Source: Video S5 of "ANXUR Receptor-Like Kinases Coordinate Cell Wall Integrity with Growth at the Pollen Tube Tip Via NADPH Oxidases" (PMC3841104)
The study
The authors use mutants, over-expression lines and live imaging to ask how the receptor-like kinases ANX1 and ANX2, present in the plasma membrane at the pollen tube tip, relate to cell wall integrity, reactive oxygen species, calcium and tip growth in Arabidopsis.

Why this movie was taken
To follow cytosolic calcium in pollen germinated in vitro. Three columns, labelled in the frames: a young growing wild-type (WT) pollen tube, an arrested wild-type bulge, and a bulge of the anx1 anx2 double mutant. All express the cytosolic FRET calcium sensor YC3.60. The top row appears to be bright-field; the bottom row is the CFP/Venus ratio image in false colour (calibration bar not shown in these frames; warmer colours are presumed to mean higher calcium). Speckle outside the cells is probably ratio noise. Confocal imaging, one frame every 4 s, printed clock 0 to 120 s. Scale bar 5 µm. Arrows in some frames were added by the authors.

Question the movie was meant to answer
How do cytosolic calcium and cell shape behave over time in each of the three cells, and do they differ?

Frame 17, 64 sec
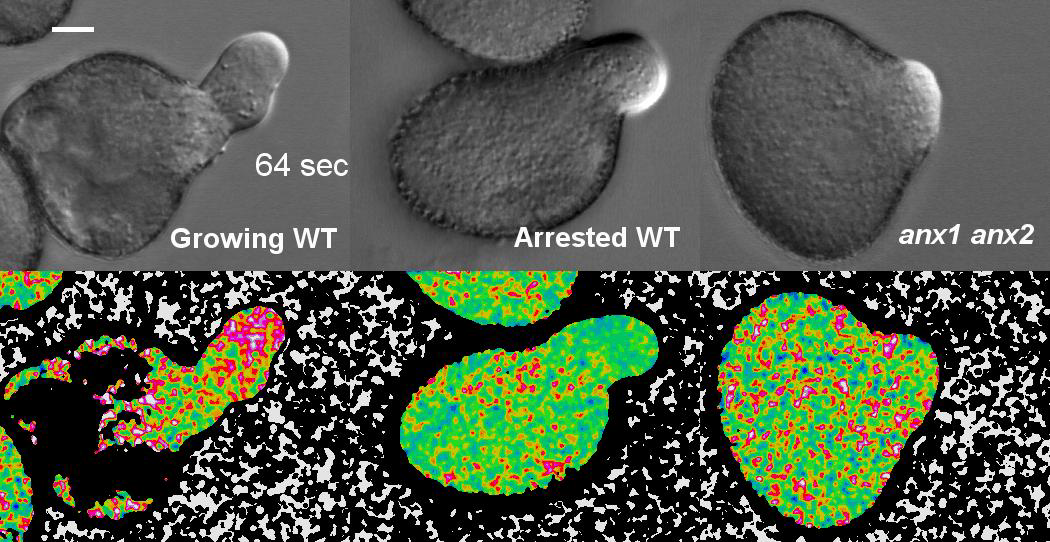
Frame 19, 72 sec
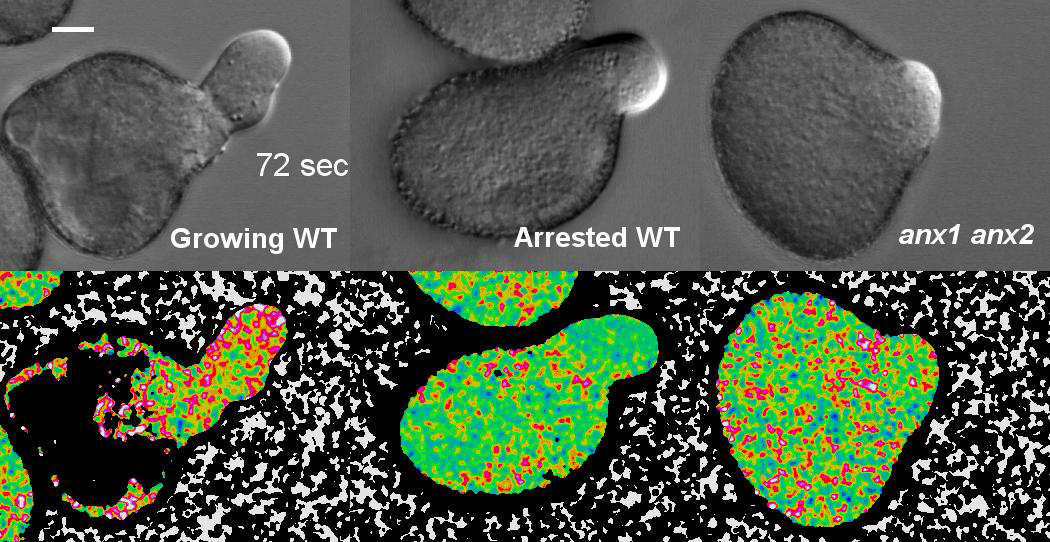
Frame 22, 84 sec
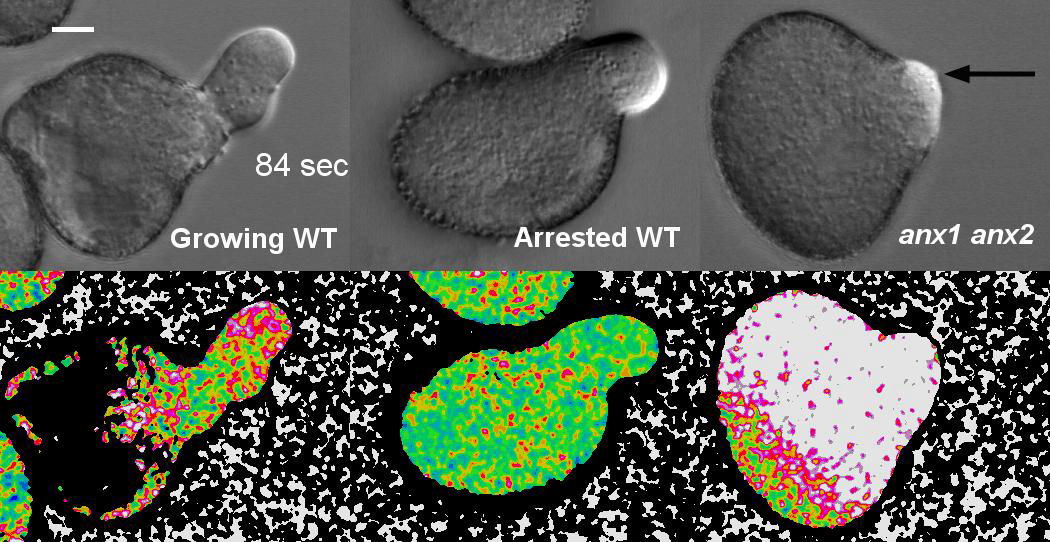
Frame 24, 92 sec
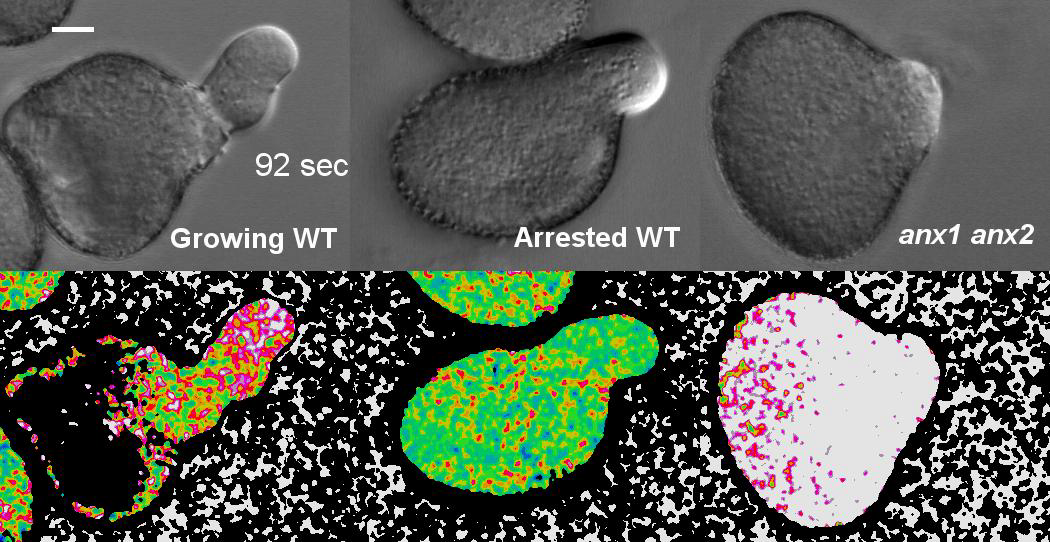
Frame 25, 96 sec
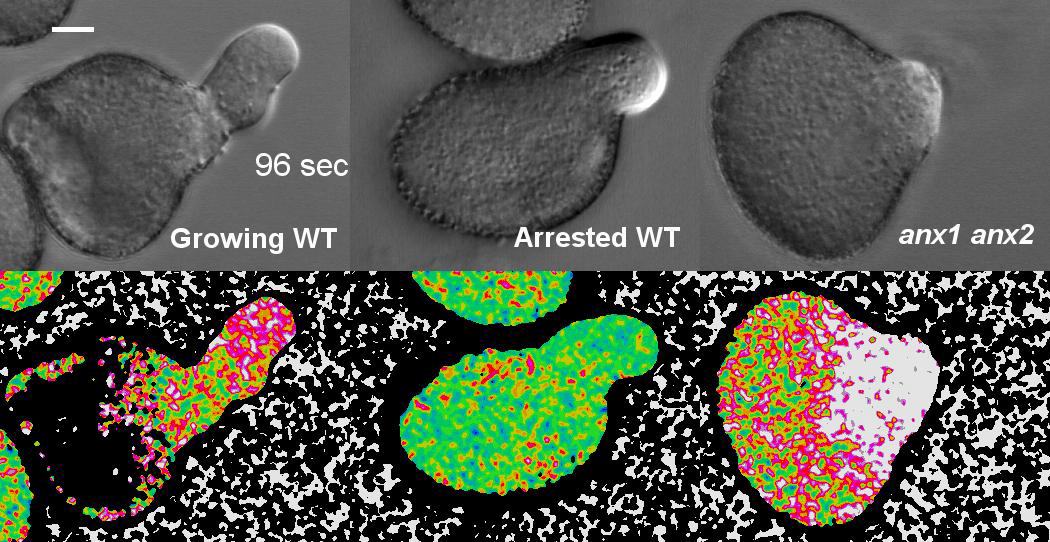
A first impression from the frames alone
A local calcium rise precedes the cell-wide flood and visible leakage. Seen: the bulge ratio rises at 76-80 s, at the authors' arrow, while the far half stays near its earlier level; the flood is seen at 84 s and material outside at 88 s. Inference: the bulge passed through a short pre-failure state, either channels opened by a yielding wall or a leak too small to see. Without ANX1/2 the cell may still sense wall failure and raise calcium but fail to turn this into repair. The order matters because it separates calcium as a trigger of rupture from calcium as its result.

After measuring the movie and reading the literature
Calcium rises locally before mutant pollen bursts
In the one bursting mutant pollen grain shown, calcium rose in the bulge about 8 seconds before it flooded the cell and 12 seconds before contents were clearly seen squirting out, an order the authors reported and arrowed themselves.

Pollen must keep its wall strong against turgor while one spot yields to form a tube. Grains lacking ANX1 and ANX2 make a bulge and may burst. The first reader saw calcium rise in the bulge before the flood.

What could not be tested comes first. There is one bursting cell, two frames before the flood, a 4 s clock, no outside dye and no mutant bulge that survives. Cause and mechanism are therefore open.

What is seen holds in that cell (1 of 1). The bulge stayed in a narrow band for 19 frames, then rose more than four standard deviations at 76 and 80 s; far and lower grain and the arrested wild-type bulge did not. No same-size patch had risen so far earlier. At 80 s the rise is less local: the mid-grain and the whole-cell mean are also slightly up. Most of the cell saturates at 84 s and all at 88 s. Outside the cell a jet is plain at 88 s; an 84 s halo is doubtful.

This is the authors' own finding. Their text reports the early rise in both bulges that burst, of 17 imaged, and Figure S9A prints these frames with arrows at 76 and 84 s. Only one of the two is shown.

The meaning is undecided. A signal that does not run away suits channels; a rise 8 s before the flood, spreading a little, with 5 mM calcium outside, suits a leak too small to see. I give them equal odds. Several results count against a stronger reading. Growing tubes show similar or larger swings without bursting. Lower external calcium increases bursting in wild type and rbohH rbohJ, and more calcium reduces it in rbohH rbohJ, which weakens calcium as a trigger, although anx1 anx2 was not tested there. A later paper found no calcium rise before ralf4 ralf19 grains collapse, nor during germination of anx1/2. Failed repair is untested.

One lead is not in the passages I read. The 'non-growing' bulge moved outward, fastest at the shoulder where the jet left, at 0.34 µm/min, steadily for 76 s and without a jump when calcium rose. The method does see a growing wild-type tip and a still arrested tip. But the arrested bulge's upper flank drifts about a third as fast, the mutant grain's far edge moves inward, and edge contrast changes, so refocus or rotation remains possible. In one cell, with no surviving bulge to compare, it does not show that creep leads to rupture.

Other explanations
1. Sub-visible leak or membrane tear, calcium as result of failure: for and against as above; 45%, level with channels.
2. Ordinary tip fluctuation unrelated to rupture: for, rises of similar size in non-bursting growing tubes, two time points only; against, 0 of 19 earlier frames in this bulge, and 2 of 2 bursting bulges by the text. About 6%.
3. Ratio noise: two consecutive frames at z of 4 or more and the top of all disc positions; under 2%.
4. Edge motion between channel scans: shoulder moves about 0.2-0.5 px per frame, the rise spans about 12 µm; about 1%.
5. Release from internal stores, or pH acting on the sensor: no test here; about 3%.

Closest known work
Nearest: PMC3841104 (source, opened): same cell, same order, 2 of 2 bursting bulges. Left as new: the size and spread of the rise and the slow outward creep of the bulge edge, in 1 cell.
PMC9810639 (opened in part): 'no Ca2+ elevation' before ralf4 ralf19 grains collapse, and none in germinating anx1/2, bups1/2, llg2/3 or maris. Same pathway; result differs and counts against a general pre-burst rise; stage may differ.
Seen as abstracts only, not opened: PMC11591785 (RALF4 peptide lowers tip calcium and halts growth), PMC2879413 (maize ZmES4 bursts tubes through a potassium channel), PMC4757038 (boron antagonist alters pollen calcium and wall). None tests calcium timing in a bursting receptor mutant in the abstract.

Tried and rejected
Noise (disc search); arrow contamination (masked); drift (within about 0.2 px to 72 s, up to 0.7 px by the end); raster-scan front (diagonal). Texture rise above the arrow at 84 s disappeared row by row, likely compression ringing. First edge tracker failed on the arrested upper flank and scored retreat; profile correlation scored +1.03 px/min outward, so that segment is unreliable. Grain texture sharpness stays 4.4-4.8 over the movie, no gross defocus. Literature searches found no closer match in an open-licence index.

